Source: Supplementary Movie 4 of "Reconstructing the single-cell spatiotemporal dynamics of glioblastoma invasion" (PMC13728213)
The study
The authors grow GFP-labelled, patient-derived human glioblastoma cells as tumours in the brains of immunodeficient mice, cut living 300 µm brain slices, and film the tumour cells in culture for days with a confocal high-content microscope (10X).

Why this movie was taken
It is part of the drug tests. After a title card, the file shows clips A to E, one patient model each: A U3013MG, B U3180MG, C U3054MG, E U3179MG (the model in D is not given in the text available here). Each clip has three panels, apparently left to right DMSO control, dasatinib (a SRC-family kinase inhibitor; 32 µM in the slice experiments) and thapsigargin (a SERCA calcium pump inhibitor; 4 µM). Green is GFP in tumour cells; red is tomato lectin-DyLight 594, which labels blood vessels and microglia/macrophages. Images are maximum projections. Intervals are 1.5 h (A, B) and 1.73 h (C); a clock in hours is printed on each panel of E, reaching 113.2 h. No scale is known.

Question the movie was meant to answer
How do tumour cells at these regions behave over several days with each drug, compared with the control, in each model?

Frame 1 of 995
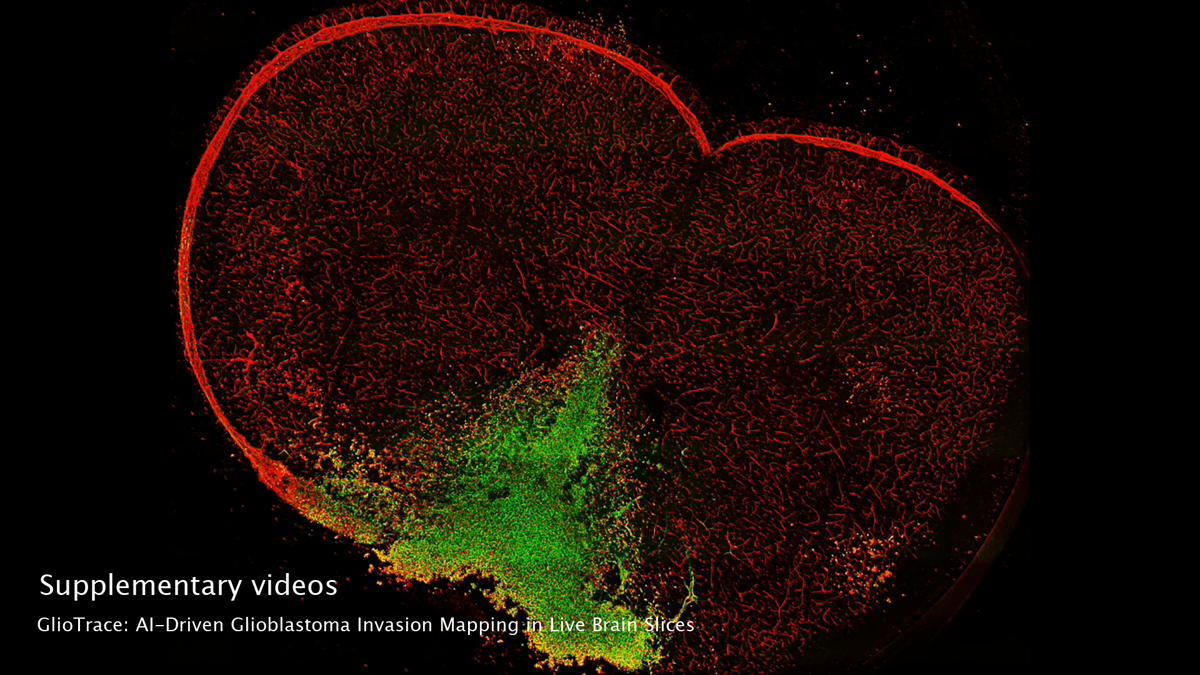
Human glioblastoma cells have colonised a living slice of mouse brain, and this title-card still shows the host tissue they must move through. GFP marks a dense tumour mass mainly in one hemisphere, reaching the slice edge opposite the cleft between the hemispheres. It narrows to a tongue pointing into deeper tissue, and its borders fray into scattered cells, as expected of diffuse invasion rather than smooth expansion. Lectin binds sugars on endothelium and microglia/macrophages, outlining a fine capillary network through both hemispheres and a strong band along the brain surface, probably meninges and their vessels. Near the tumour, the close-up shows lectin-positive dots among the short capillary segments, possibly gathering macrophages; where lectin and GFP coincide, immune cells, dying tumour cells or projected overlap could explain it.

In other work, glioma cells invade by extending a leading process, gripping vessels or white matter, and pulling the nucleus forward with actomyosin. Dasatinib should weaken the SRC-family signalling that turns over adhesions. Thapsigargin blocks SERCA, emptying ER calcium stores and raising cytosolic calcium, so ER stress and death may follow. The clips will test whether each patient model stalls, changes shape or dies. This single image establishes invasion already under way, but no movement or drug response yet.

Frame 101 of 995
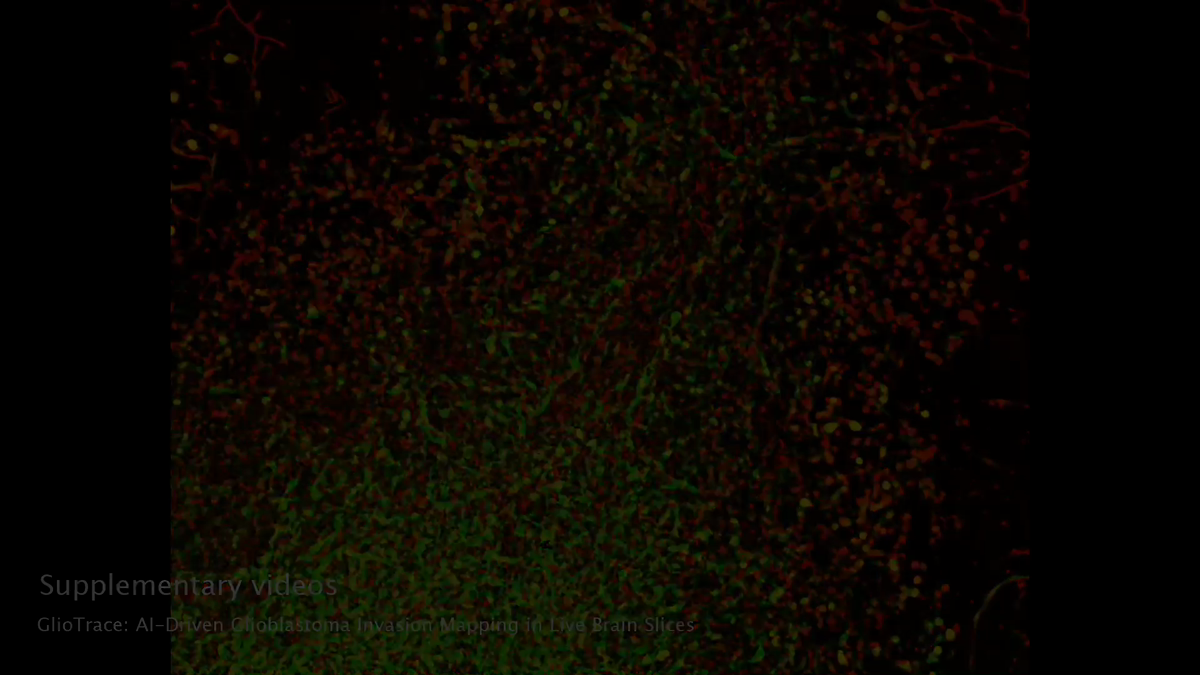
The tumour is organised as a dense core inside a mixed cellular border. At the magnification reached here, the core proves to be packed with short, elongated GFP-positive cells, some lined up in strands toward the tongue's tip, as cells following vessels or fibre tracts would be. Lectin marks many rounded bodies between them and along both flanks, quite unlike the branched capillaries beyond. This supports the earlier suggestion of microglia/macrophages at the border, although dying cells or fragmented vessels could also bind lectin.

Just outside the border, a few capillary segments carry both signals. Tumour cells may be hugging these vessels, but projected overlap could look the same. A small gap in the core seems to close during the approach, so tumour cells may be moving into it, but the changing magnification prevents a firm comparison.

The final dimming is the title fading, not GFP loss. No drug comparison has begun.

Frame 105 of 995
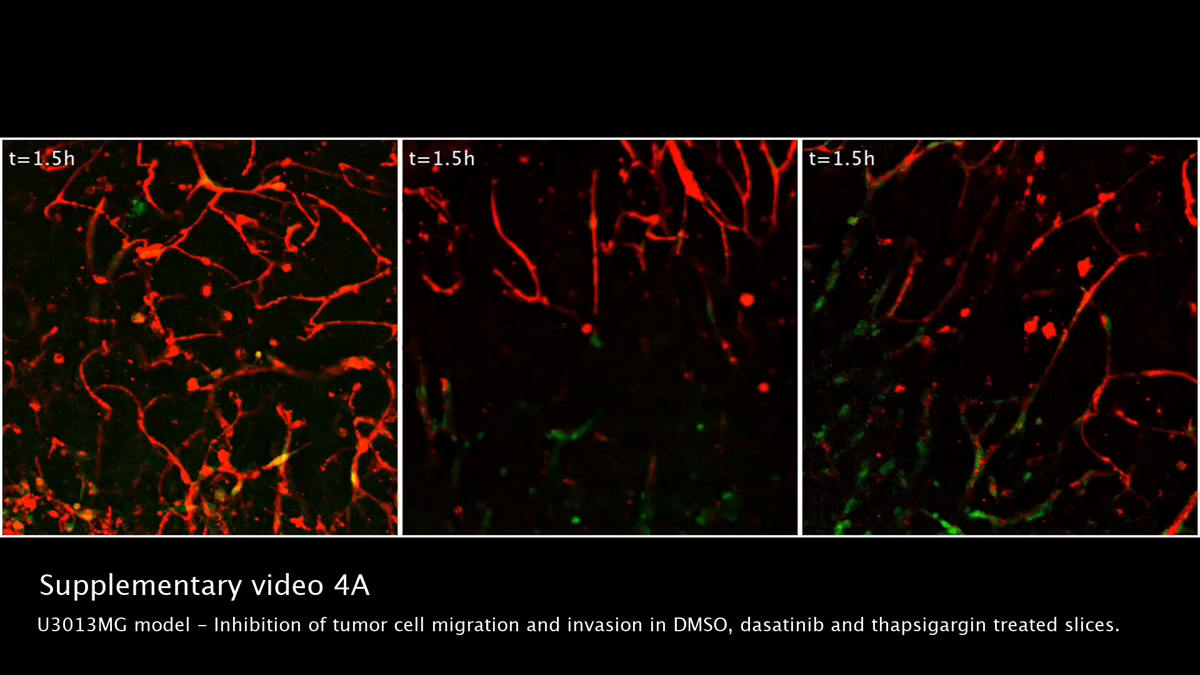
In these U3013MG slices, tumour cells are already associated with blood vessels at the first time point, 1.5 h, consistent with vessels serving as tracks for invasion. In the DMSO control, a few spindle-shaped cells carrying both signals lie along capillaries, and one extends a fine process off its vessel. Rounded lectin-positive bodies, probably macrophages or microglia, crowd one edge. In the thapsigargin slice, GFP-positive cells form elongated strands, several following vessel branches and a fork. In the dasatinib slice, scattered GFP-positive cells occupy tissue with few labelled vessels, next to a well-labelled capillary bed. Vessels there may be lost, poorly stained or out of depth.

These differences probably reflect the regions chosen more than the drugs. SERCA block can shift calcium within minutes and dasatinib can silence SRC quickly, but stalled migration or death takes longer to show. Each slice must therefore be judged against its own start; no movement is visible yet.

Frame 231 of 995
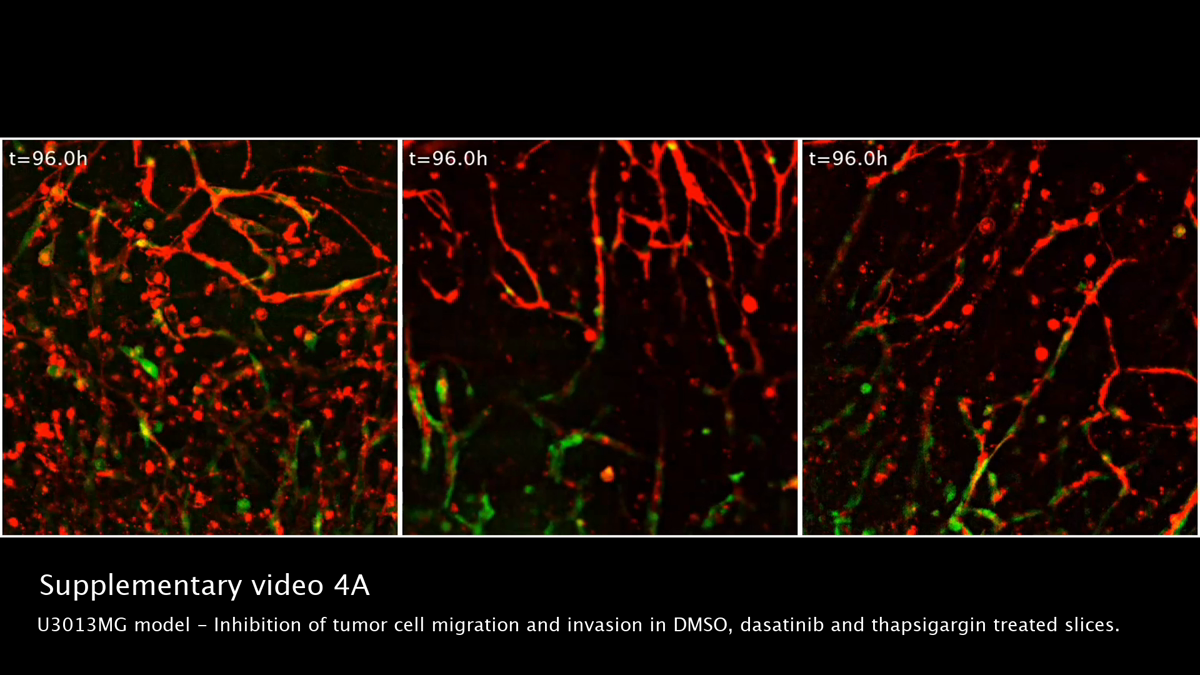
In the DMSO slice, U3013MG cells invade over four days: spindle-shaped GFP-positive cells appear beyond the starting border by 16.5 h, and by 49.5 h some lie across open tissue while others sheathe capillaries, so this model appears to use both routes. At 52.5 h, within one 1.5 h interval, most cells in open tissue pull in their long processes and round up, while several on capillaries stay elongated; long shapes return over the next 5-8 h. Lectin brightens in all three slices from the same step, so fresh medium or another handling disturbance probably caused both, and vessel contact may hold a cell's shape through it. Behind the invading cells the capillary network breaks into beads and short pieces, while rounded lectin-positive bodies multiply, probably macrophages/microglia with some vessel debris; the brighter lectin exaggerates the rise. Tumour cells may displace or damage endothelium, but vessels without blood flow also decay.

In dasatinib, most GFP-positive cells stay near their original sites and form branched strands, while the neighbouring capillary bed survives. A few GFP-positive spots appear along these vessels, and by 76.5 h a thin strand bridges to the nearest vessel end, so spread is restricted, not abolished, as expected if SRC block slows adhesion turnover. These cells show no rounding at 52.5 h.

In thapsigargin, strands persist along the forked vessel and reach farther up it, while the strands at the opposite side look thinner and patchier. Some cells may be lost there, but mass death is not evident.

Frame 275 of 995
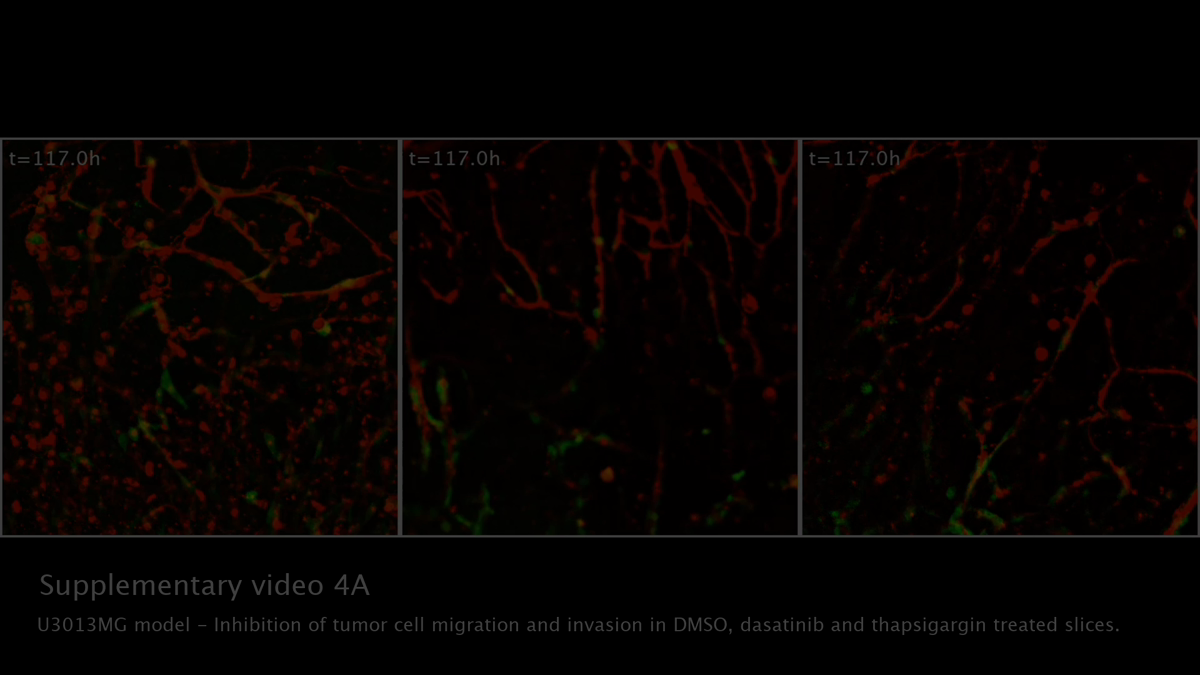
Even at the end of the clip, U3013MG cells in DMSO remain motile. One bright cell near the broken capillary creeps obliquely until about 105 h, sideways and slightly back toward the crowded tumour side, so motility here is not the same as advance. By 108 h its compact body has become triangular with forked processes, one pointing at a round lectin-positive body below the capillary piece, and it then stays nearly in place. Such a pause probably reflects probing for a new direction, as glioma cells do elsewhere before the nucleus advances. A partner cell that lay against it separates and stays compact. By about 111 h an elongated GFP-positive cell reaches the remaining capillary piece and is still there at 117 h, as expected if vessel remnants offer footholds. The thin, curved end of that capillary has meanwhile collapsed into thick fragments, so vessel breakdown continues, whether from tumour pressure or lost blood flow.

In dasatinib and thapsigargin, tumour strands largely keep their positions and shapes. The cells persist without clear further advance, so restrained movement fits better than mass killing, although static GFP cannot prove viability. The final dimming is a fade, not GFP loss.

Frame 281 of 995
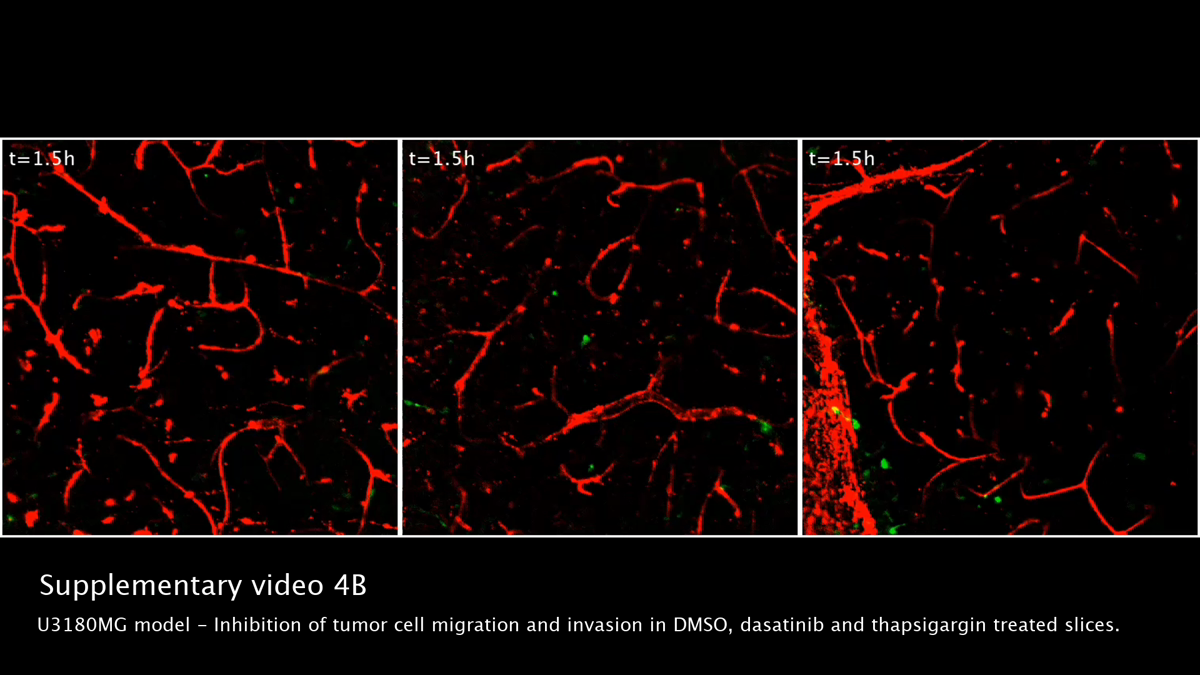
In U3180MG, tumour cells start as sparse, mostly compact single cells in tissue with few of them, unlike the vessel-hugging strands of U3013MG. This is a new set of slices at 1.5 h, so it sets a baseline rather than continuing the previous response. In DMSO, only a few dim GFP-positive cells lie near the edges and one corner, among well-labelled capillaries and short vessel pieces. In dasatinib, scattered small cells sit mostly between vessels. One touches the end of a larger vessel, whose paired walls show lectin lining the endothelium around a lumen.

In thapsigargin, GFP-positive cells gather beside a broad, granular lectin-positive band, probably a large vessel or a brain-surface membrane, and one overlaps it. They may be using it as a route, but projection could create the contact.

Compact shapes may mean this model migrates with short processes, or that cells are still recovering from slicing. Cell number and vessel setting already differ between slices, so drug effects must be judged by later change within each one.

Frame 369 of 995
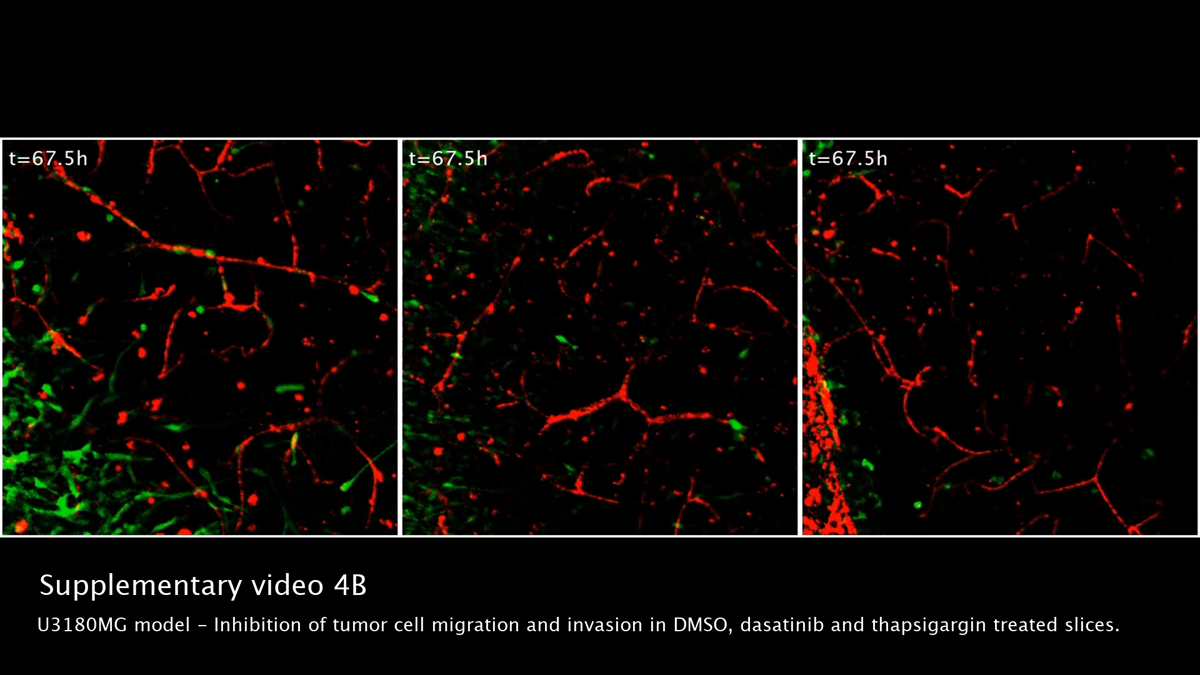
U3180MG turns out to be strongly invasive in DMSO: cells spread from one corner from 13.5 h and form a dense, advancing population by 67.5 h. Entry of cells from outside the view, division and brightening GFP could all contribute. Ahead of it, long-tailed cells cross open tissue, while others sit along the long vessel and smaller branches, so this model also appears to use both routes. These long processes weaken my earlier idea that it migrates with short ones.

In dasatinib, many short, dim GFP-positive cells appear along one flank, mostly after 34.5 h, but few reach the interior, and the cell at the larger vessel's end stays there. SRC inhibition may limit elongation and advance without abolishing entry.

In thapsigargin, tumour cells remain near the lectin-positive band. Most of the bright ones hold position for hours; one pushes out a short process at about 66 h, and another dims sharply between 66.0 and 67.5 h, as a dying cell would, though a depth change could look the same. The band's upper limb breaks up by 30 h, and in dasatinib the vessel's paired walls merge, probably as its unperfused lumen collapses. Vessels thin in all three slices, so this change is not drug-specific, and fading lectin could produce it as well as vessel loss.

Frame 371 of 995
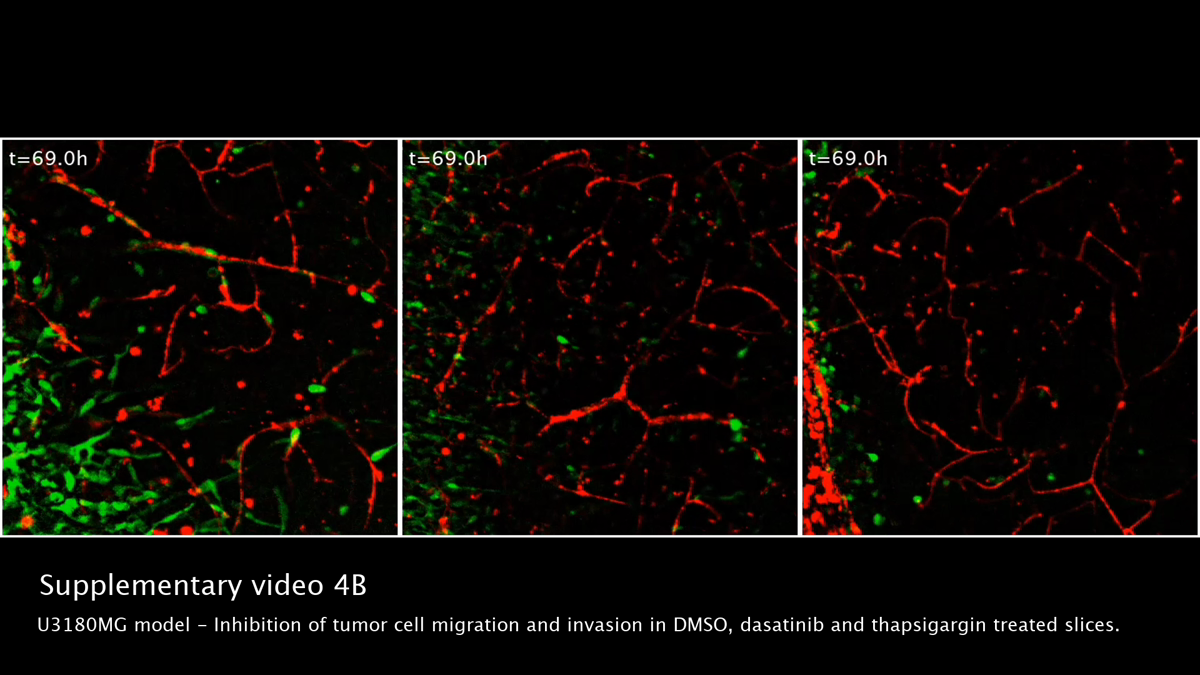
The thapsigargin slice shows that much of its capillary bed was still there: within 1.5 h, scattered lectin-positive pieces reconnect into long branches and loops along their earlier paths. Endothelium could hardly rebuild such a network that fast, so fresh lectin, perhaps with new medium, or a different focal depth probably made it visible again. Fainter branches also return in dasatinib. GFP-covered area jumps by about half in all three slices at the same step, far more than growth or migration could give in this time, so the view or its depth was probably reset too and the apparent gain in cells should not be read as invasion.

In DMSO, U3180MG cells ahead of the dense population are shorter and rounder. The long-tailed cell near the curved vessel now has its body beside that vessel, where its process had pointed. This fits forward movement of the nucleus and cell body along a leading process, then tail shortening, though a brief handling disturbance could also shorten processes.

In dasatinib, the cell at the larger vessel's end stays put and the flank population makes no clear advance. Thapsigargin-treated cells remain mostly compact near the band, with a few rounded cells farther inside, but rounding alone does not establish death.

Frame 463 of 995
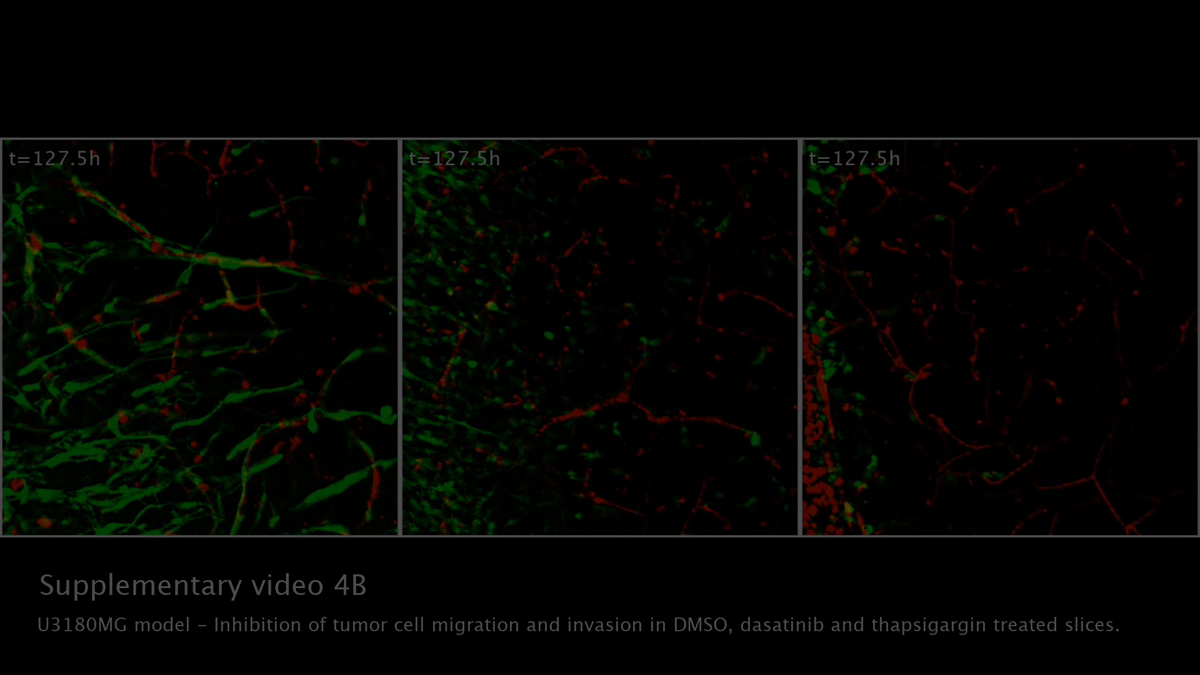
In DMSO, U3180MG cells recover from their rounding and invade as aligned, elongated streams. Long processes reappear by 79.5 h, supporting a temporary handling disturbance at 69 h. By 103.5 h many cells run roughly parallel across open tissue, and by 127.5 h thick, long-tailed cells reach the opposite side. Shared fibre tracts or contact with neighbours probably align them. Others spread along the long vessel and into its side branches, sheathing much of it by 115.5 h, so the two routes operate together.

In dasatinib, the flank population becomes denser and scattered short cells reach farther inside, but no long streams form and the cell at the larger vessel's end barely moves. SRC inhibition probably limits stable protrusion and adhesion turnover, slowing spread without stopping it.

In thapsigargin, GFP-positive cells increase along the band, especially at its upper end, yet few enter deeper tissue. Survival with poor invasion fits better than complete killing. Lectin weakens again in all three slices, consistent with fading label. The final dimming is a fade.

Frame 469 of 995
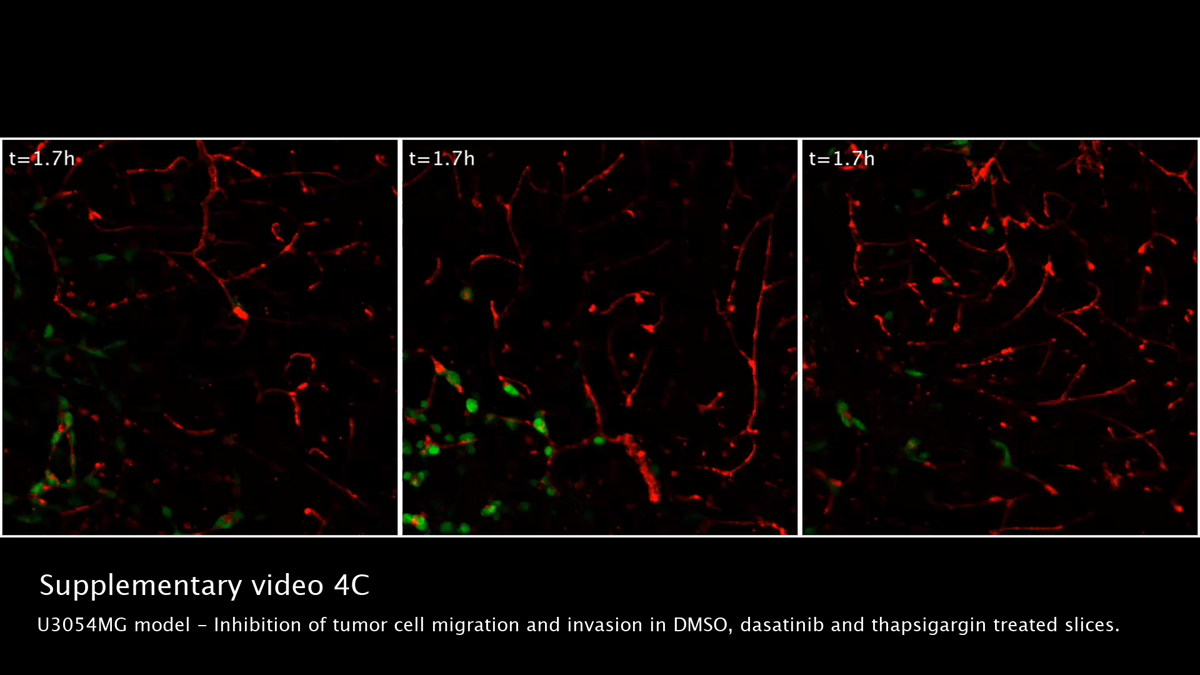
In U3054MG, tumour cells hold a side or corner of each new slice and already line capillaries there, while most of the tissue ahead is still free of them. In DMSO, GFP-positive cells coat a narrow capillary loop, and dimmer spindle-shaped cells lie off the vessels nearby, so this model may be able to use both routes. In dasatinib, brighter, mostly rounded cells crowd one corner, several strung like beads along capillaries that lead toward a thick, granular lectin-positive vessel. SRC inhibition could round cells within this time by weakening adhesions, but a denser tumour region or slicing stress could look the same. In thapsigargin, only a few dim, short or curved cells sit among well-labelled capillaries, too few to judge cell loss.

This is a 1.7 h baseline and shows no movement yet. The test is whether DMSO cells advance along the capillaries ahead and whether the rounded dasatinib cells elongate.

